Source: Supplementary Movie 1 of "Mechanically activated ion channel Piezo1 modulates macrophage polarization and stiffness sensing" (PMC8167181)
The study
The authors work with macrophages grown from mouse bone marrow and ask what the mechanically activated cation channel Piezo1 does in them, using gene knockout, siRNA, drugs, calcium imaging and substrates of different stiffness.

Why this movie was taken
It compares cells given non-target siRNA (left panel, siControl) with cells given siRNA against Piezo1 (right panel, siPiezo1), on fibronectin-coated glass-bottom dishes 72 h after siRNA treatment. Cells express Salsa6f, a cytosolic sensor excluded from the nucleus, made of calcium-sensitive green GCaMP6f fused to calcium-independent red tdTomato. Colour shows the green/red (G/R) ratio, from dark purple (low) to yellow (high); a higher ratio means more cytosolic calcium. Cells are first imaged at rest in Ringer solution, then 300 nM Yoda1, a chemical agonist of Piezo1, is added; a label above the panels names it. Confocal imaging; the printed clock runs from 0 to 348 s. Scale bar 50 µm.

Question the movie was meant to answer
How does cytosolic calcium behave before and after Yoda1 is added, and does this differ between the two siRNA treatments?

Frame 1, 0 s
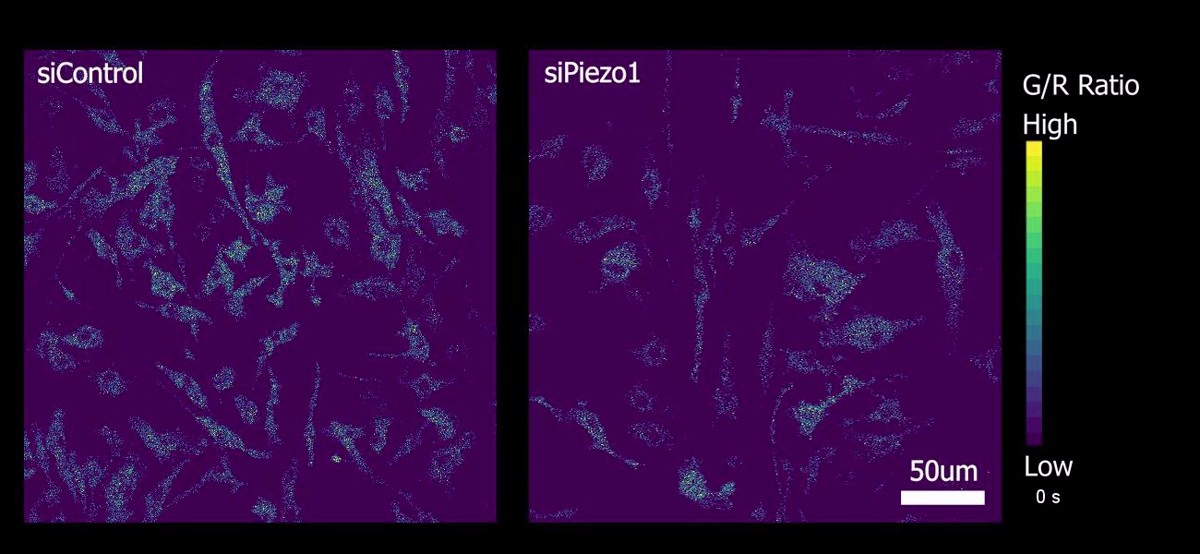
These bone-marrow-derived macrophages hold cytosolic calcium low at rest. In cells generally, that means around 100 nM against a millimolar level outside, maintained by pumps in the plasma membrane and ER, so opening even a few cation channels should produce a fast, large rise. Piezo1 is one such channel, a trimer that normally opens when membrane tension flattens its curved blades. Yoda1 binds the channel and makes it open more easily, so it tests how much functional Piezo1 each cell carries; siRNA-treated cells should respond less if knockdown has depleted the protein after 72 h.

No Yoda1 is present yet, and both populations sit near baseline: Salsa6f reports low to intermediate ratios in nearly every cell, with only a few control and knockdown cells modestly higher. Those could be small spontaneous signals, perhaps from adhesion-generated tension, but one frame of grainy ratio cannot separate them from noise. The macrophages have spread on fibronectin, some elongated with long thin processes, others rounder or branched, and several show a dim centre where the sensor is excluded from the nucleus. The knockdown field holds fewer cells, so the fair comparison is calcium per cell, not total signal.

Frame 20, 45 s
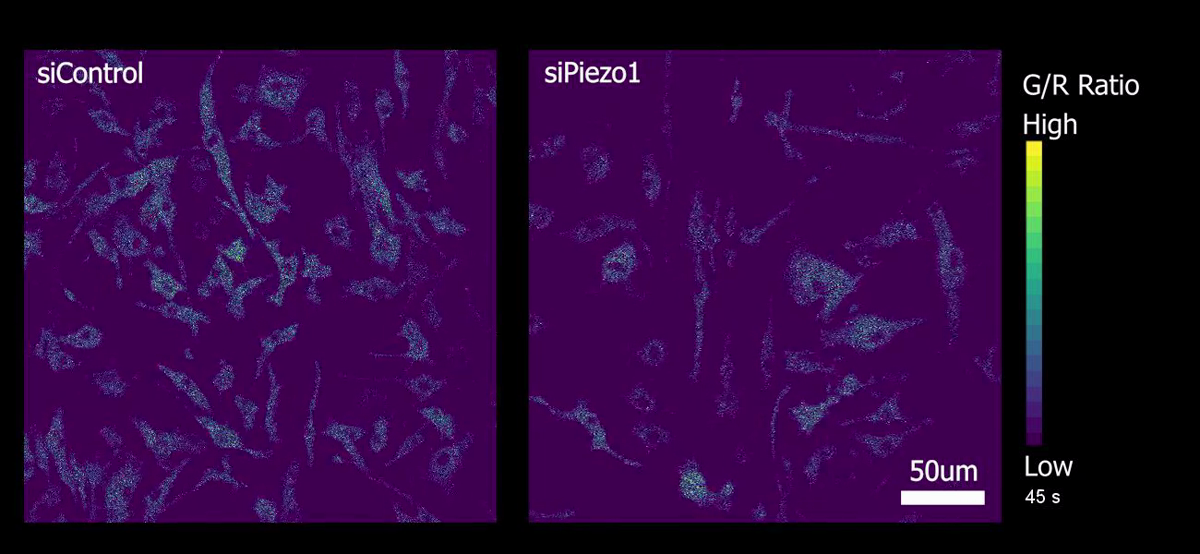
Both macrophage populations hold their resting calcium steady for these 45 s, still without Yoda1. No cell shows a whole-cell rise and recovery, and the Salsa6f ratio changes only as pixel grain that reshuffles from moment to moment. Influx and leak therefore appear balanced by pumping.

The few modestly higher cells, such as a small spiky control macrophage in the central cluster and a compact knockdown cell at the field's lower edge, stay higher throughout. That weakens my earlier suggestion of brief spontaneous signals and fits a lasting cell-to-cell difference, perhaps in calcium set point, though sensor level or cell thickness could bias a noisy ratio.

Resting calcium does not clearly separate the two treatments, so it says little about knockdown. Piezo1 may be mostly closed at rest; in other adherent cells it produces brief, local calcium flickers near the membrane, which this grainy whole-cell view could miss. The stable baseline makes a later Yoda1 response easier to interpret.

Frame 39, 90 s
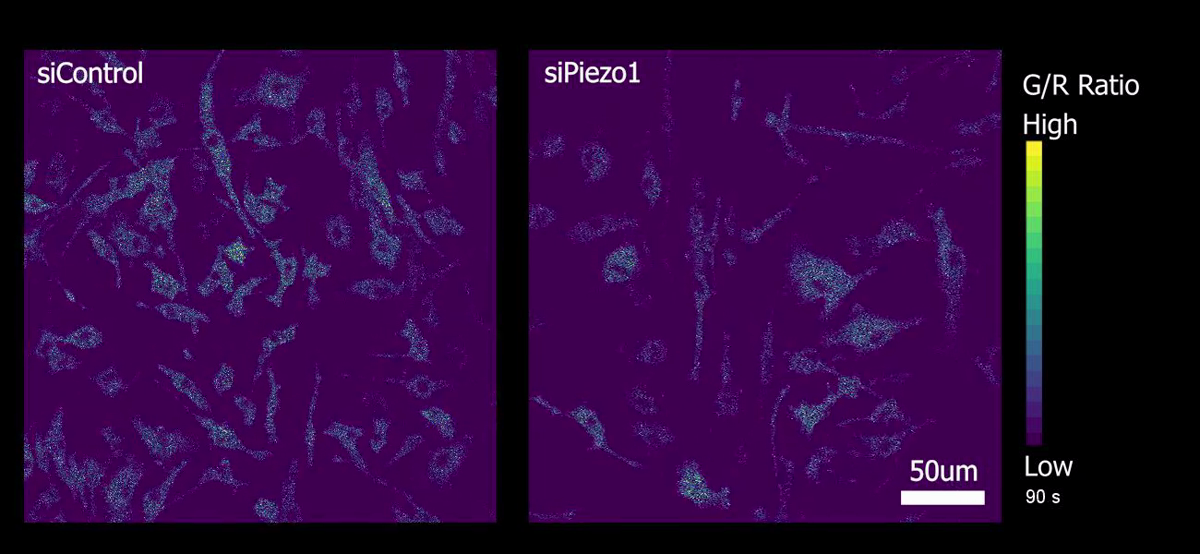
One control macrophage fires a brief spontaneous calcium signal, while both populations otherwise stay at resting calcium, still without Yoda1. In a thin, elongated cell in the lower part of the control field, Salsa6f jumps to near the top of its range at 66 s, mainly along one half of the cell. It is at baseline at 60 s and again by 75 s, so the rise and recovery together take less than 15 s. Calcium must have entered the cytosol quickly there and then been cleared by pumps and buffers before the whole cell filled.

The source could be a short burst of channel opening at the membrane, possibly Piezo1 under local tension, or IP3-driven release from the ER; the ratio cannot tell these apart. Spontaneous signalling is therefore possible at rest, but rare. No knockdown cell shows a comparable rise, yet one event among more numerous control cells is too little to show an effect of Piezo1 loss.

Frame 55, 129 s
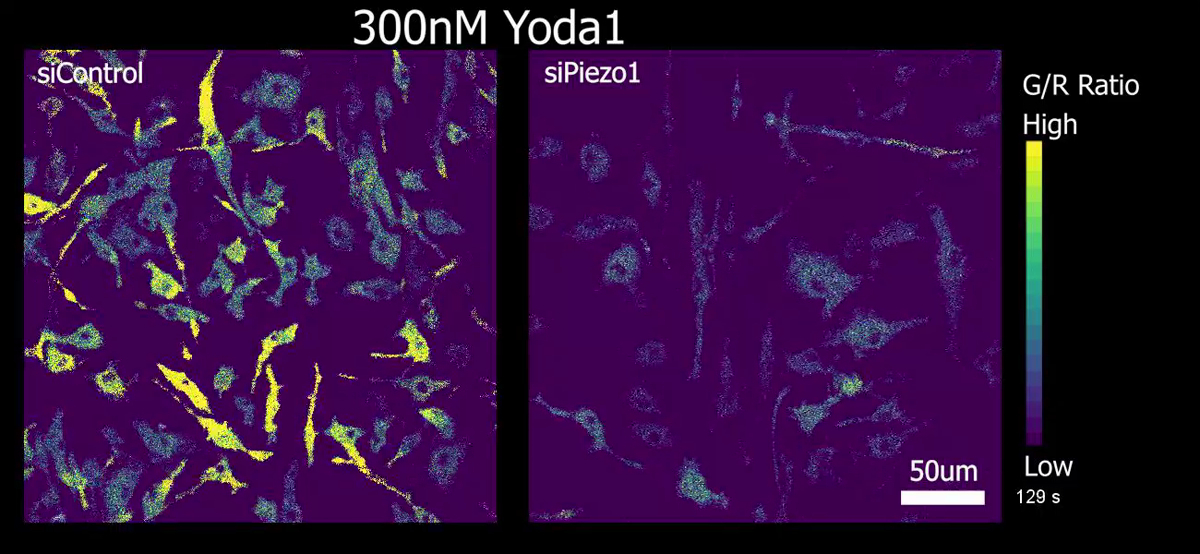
Yoda1 is now opening Piezo1 in the control macrophages, and calcium floods their cytosol, while most knockdown cells barely respond. Both populations are still at rest at 117 s. By 120 s, as the label appears, Salsa6f lights up in thin control processes, their tips and small cell pieces; by 129 s many control cell bodies, especially elongated ones, reach the top of the scale.

This thin-parts-first order fits entry across the plasma membrane, because a process has much membrane for little cytosol and so fills faster. Denser or more tensed Piezo1 there is also possible, and ER release may add to the rise. Several broad control cells remain near baseline, perhaps because they fill more slowly or carry fewer channels.

Among knockdown cells, mainly one long process and one small clustered cell rise, and only modestly, probably through residual Piezo1. The similar resting levels make channel loss the likeliest explanation, though only about 9 s have passed and responses could be delayed.

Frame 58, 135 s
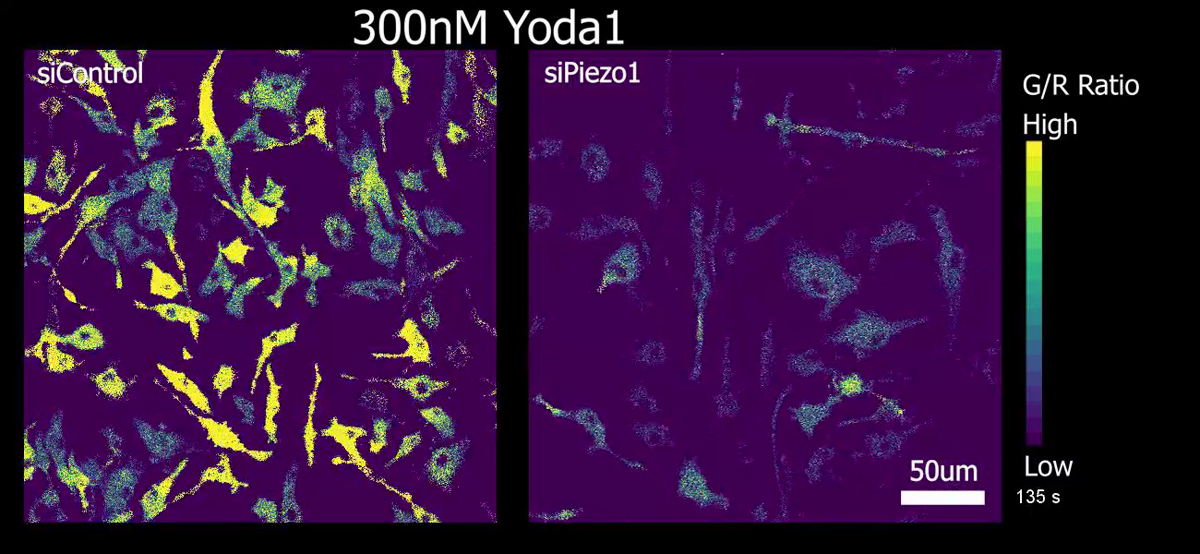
Calcium keeps building in the control macrophages as Yoda1 holds Piezo1 open, and entry is now outrunning clearance in the cell bodies as well as the processes. A star-shaped cell and its polygonal neighbour in the central cluster fill to the top of the Salsa6f scale. In a nearby elongated cell, the ratio is high at one process tip by 132 s and through most of the body by 135 s, which supports the idea that thin parts fill first. Cells already at the top stay there, so pumps have not visibly restored baseline, though the capped scale hides any further rise.

Several broad control cells are only now climbing, and others still lag. Slow filling explains some of this, but differences in channel number or Yoda1 arrival probably contribute.

Knockdown macrophages still respond weakly: the small clustered cell rises further, and a few process tips brighten, while the long process seen earlier dims at its end. These small, local signals fit residual Piezo1 whose influx clearance can largely match.

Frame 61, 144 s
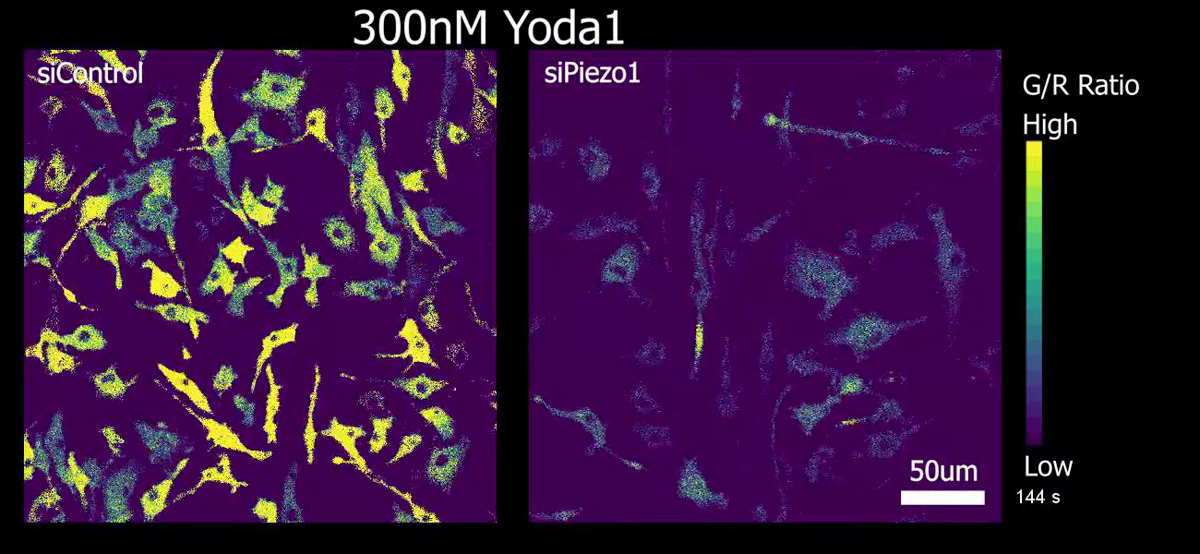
The lagging control macrophages are now filling with calcium, so nearly all of this population responds to Yoda1, on different schedules. A round cell, a small star-shaped one and a broad cell with a dark nucleus climb from 135 to 144 s, and a compact group in the central cluster rises too, which favours slower filling over absence of channels. Some early responders are already slipping: the elongated cell that filled by 135 s peaks near the top of the Salsa6f scale at 138 s and falls to intermediate by 144 s, first at one end, and part of a broad cell peaks around 138–141 s, then eases. Clearance is probably catching up with influx there, through plasma-membrane and ER pumps. Most other elongated cells remain at the ceiling.

Knockdown macrophages produce local, passing signals instead. The lower end of one long process dims by 138 s, then reaches the top of the scale by 144 s while its cell body stays low; the small clustered cell meanwhile declines. Residual Piezo1 could cause such bursts where little cytosol dilutes the entry, though spontaneous release is also possible.

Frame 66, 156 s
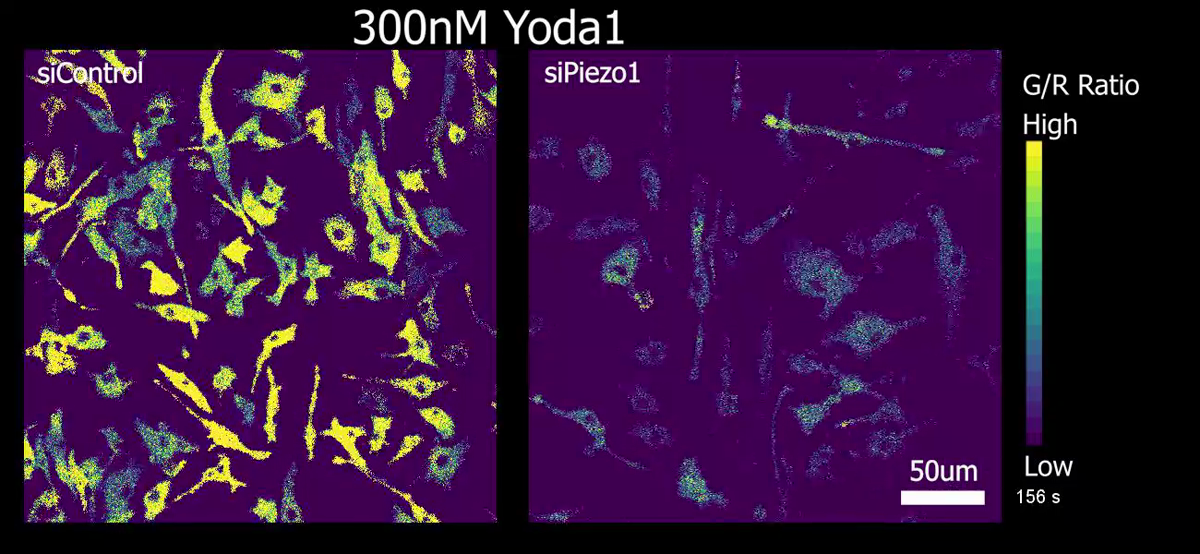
Calcium in the control macrophages is now diverging from cell to cell as influx, release and clearance reach different balances under continued Yoda1. Many elongated cells stay at the top of the Salsa6f scale, so entry still matches or exceeds pumping there. The round cell keeps filling until most of its cytosol is near the ceiling, and a flat neighbour follows, first at one end. The compact group in the central cluster, which peaked at 144 s, now declines, and one long process loses calcium while its cell body stays moderate.

A large broad cell dips until about 150 s, then climbs again by 156 s. If this is the cell that eased earlier, that easing was not lasting clearance. Renewed Piezo1 entry or calcium-triggered ER release could drive this second rise.

In the knockdown field, the process-end burst collapses by 150 s, showing that clearance can overcome it. One thin cell then brightens along its length, and by 156 s a polygonal left-hand cell rises weakly around its nucleus while a small projection beside it lights up. Most other cell bodies remain low, consistent with sparse residual Piezo1.

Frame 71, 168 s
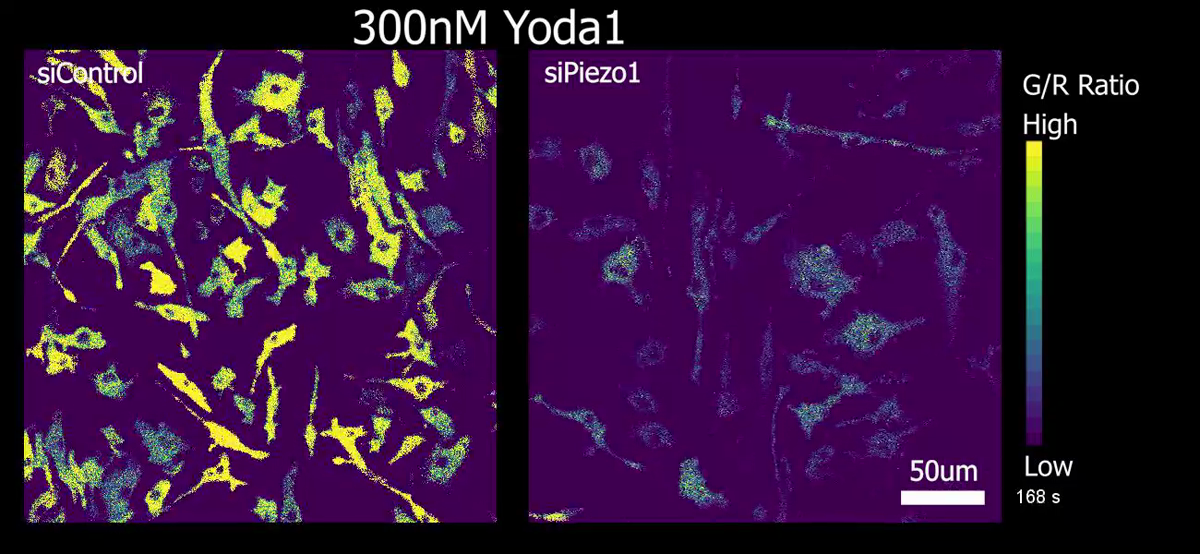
Clearance is gaining on Piezo1-driven influx in some control macrophages, while many still hold high calcium about 48 s after Yoda1. The round cell that had just filled falls steadily from about 159 s to an intermediate level by 168 s, and its flat neighbour eases too. One straight, elongated cell loses the signal along its upper length but keeps it at its lower end, so calcium can recover region by region within a cell. Pumps probably drive this, perhaps helped by emptying ER stores; Piezo1's fast inactivation is a weaker candidate because Yoda1 slows it [PMC4456433]. Other elongated and compact cells remain at the ceiling, and one branched central cell refills at its upper end, so recovery is neither synchronous nor final.

In the knockdown field, the thin cell that had brightened declines, and the projection beside the polygonal left-hand cell fades as that cell's own modest signal fluctuates around its nucleus. Two broad cells rise modestly, and a fragment at the lower edge lights up. Some knockdown cells may therefore respond late and weakly, as sparse residual Piezo1 would allow, but none of the broad bodies approaches the control peak.

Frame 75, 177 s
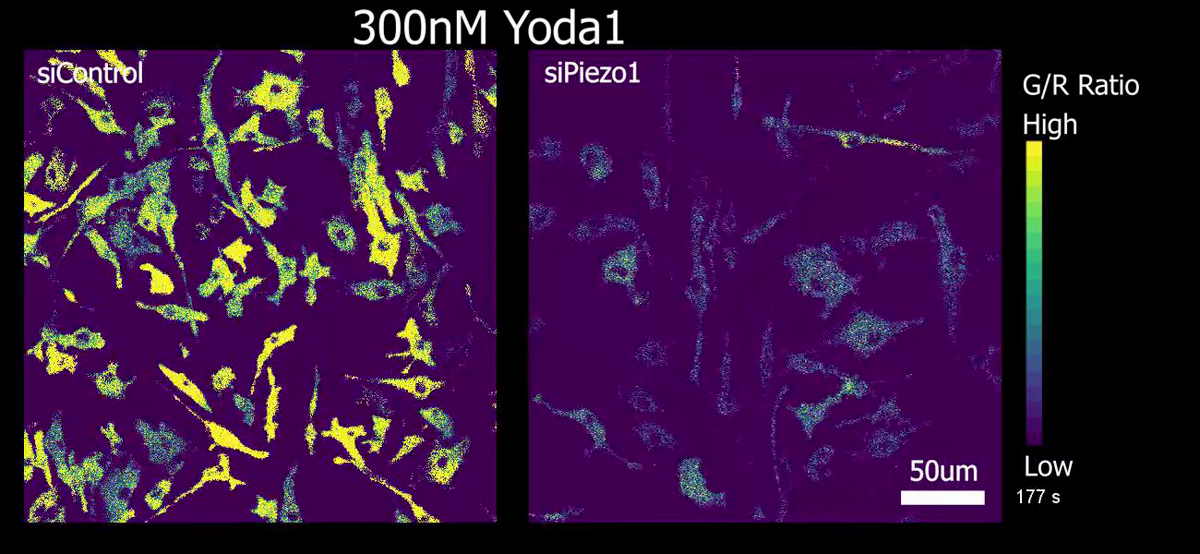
Control macrophages are still rebalancing calcium one by one almost a minute into Yoda1, with slow declines in some cells and renewed rises in others. The long upper cell loses its high Salsa6f ratio along its upper shaft, and an elongated central cell slips from near the ceiling, mostly by 177 s. Meanwhile a broad cell near the lower right, which had stayed low, climbs steadily, the round cell partly refills, and parts of the central cluster refill. Because neighbours move in opposite directions, fading agonist is an unlikely explanation; each cell's own channel activity, pumping and ER release or refilling probably matter more. Even the decliners remain well above rest, so influx apparently continues.

In the knockdown field, the long upper cell fires a late local signal: between 174 and 177 s calcium jumps along one process and beside its body, while its opposite end stays low. The small clustered cell that responded first, at 129–135 s, brightens again from 174 s, but the two broad cells that had risen modestly ease, and the lower-edge fragment goes dark. These signals remain local or brief, consistent with residual Piezo1, though ER release could contribute.

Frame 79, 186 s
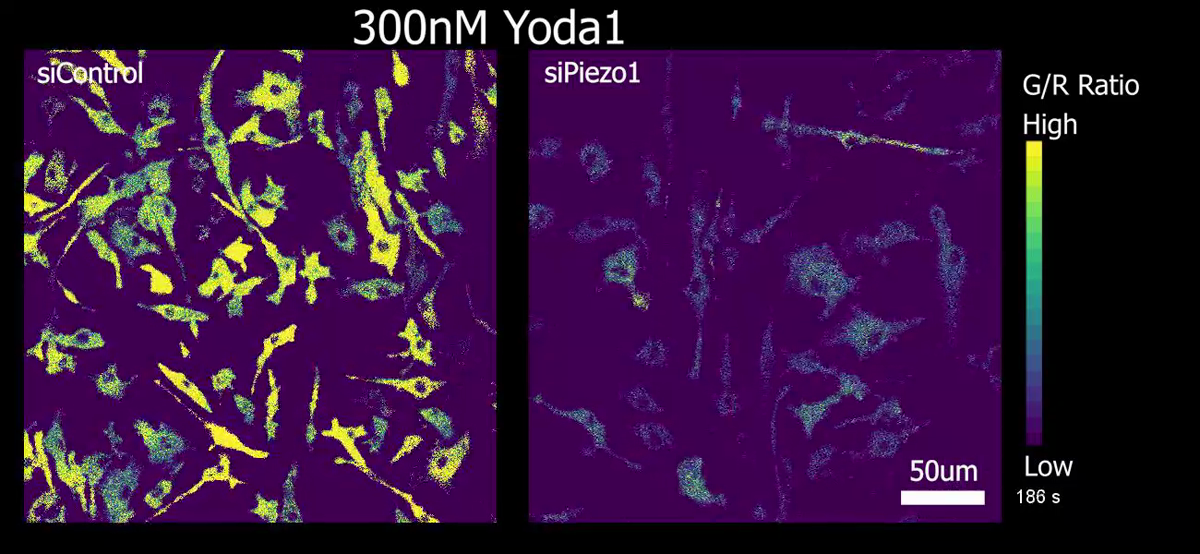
Control macrophages still hold high calcium more than a minute into Yoda1, and some regions refill while others empty, so influx and clearance remain close to balance. The branched central cell, already refilling, now fills along its thin upper arm, which rises from low at 177 s to near the top of the Salsa6f scale by 180 s and holds there as its upper end brightens. A slender lower cell regains calcium in its upper half while its lower half loses it, so one cell can hold opposite trends. Meanwhile the round cell, which had partly refilled by 180 s, falls again, and a long process from the left-hand cluster dims. Renewed Piezo1 entry would refill thin parts quickly, though ER release could do the same.

In the knockdown field, the long upper cell's signal eases but persists along its shaft, and the small clustered cell peaks around 180 s, then fades. New small signals appear by 183 s at the projection beside the polygonal left-hand cell, a site that also lit at 156 s, and in a thin central process. Their cell bodies do not yet fill, so influx through any residual Piezo1 remains too small or brief to overwhelm clearance.

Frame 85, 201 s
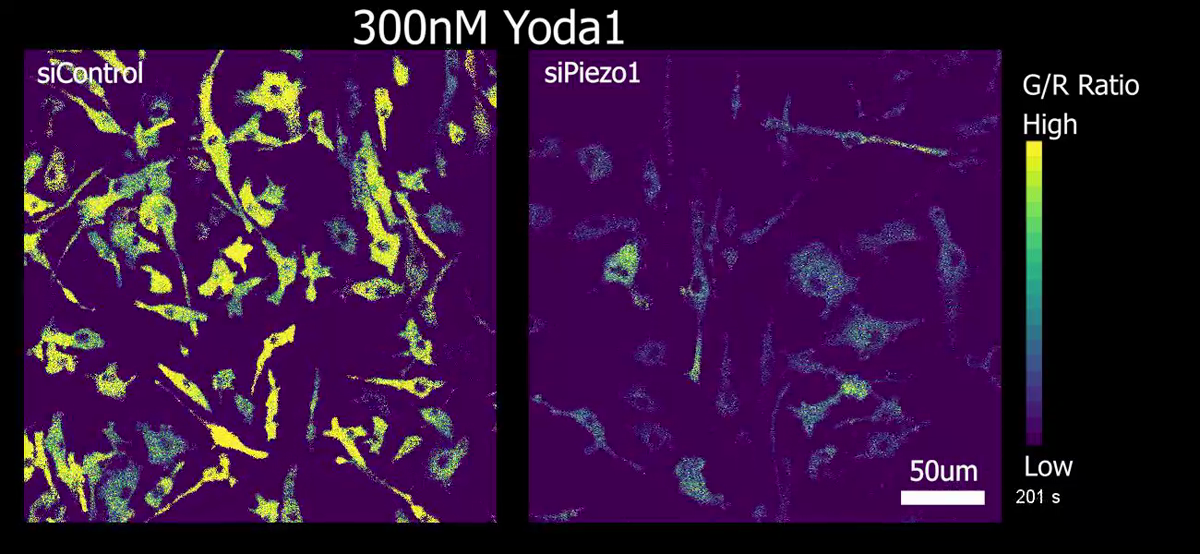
Calcium in the control macrophages stays high about 80 s into Yoda1, but the balance between influx and clearance keeps shifting within individual cells. The long upper cell, which had been declining, refills along its shaft and body to near the top of the Salsa6f scale by 201 s, and the long process of a horizontal lower cell also rises. The branched central cell loses the calcium it had just gained in its thin arm, mainly after 192 s, and its upper end eases; the slender lower cell empties too. These reversals suggest repeated entry or ER release against continuing clearance, rather than one simple decay.

Among knockdown macrophages, the polygonal left-hand cell fills much of its body from 192 to 201 s, after its projection had lit first, while the projection fades by 201 s; a local signal in a thin part can therefore precede a whole-body rise. The small clustered cell on the other side of the field also brightens again by 201 s. A long process brightens at its lower tip by 192 s and then farther up, probably the process that burst near 144 s. Residual Piezo1, possibly amplified by ER release, could drive such repeats, yet most knockdown bodies stay low.

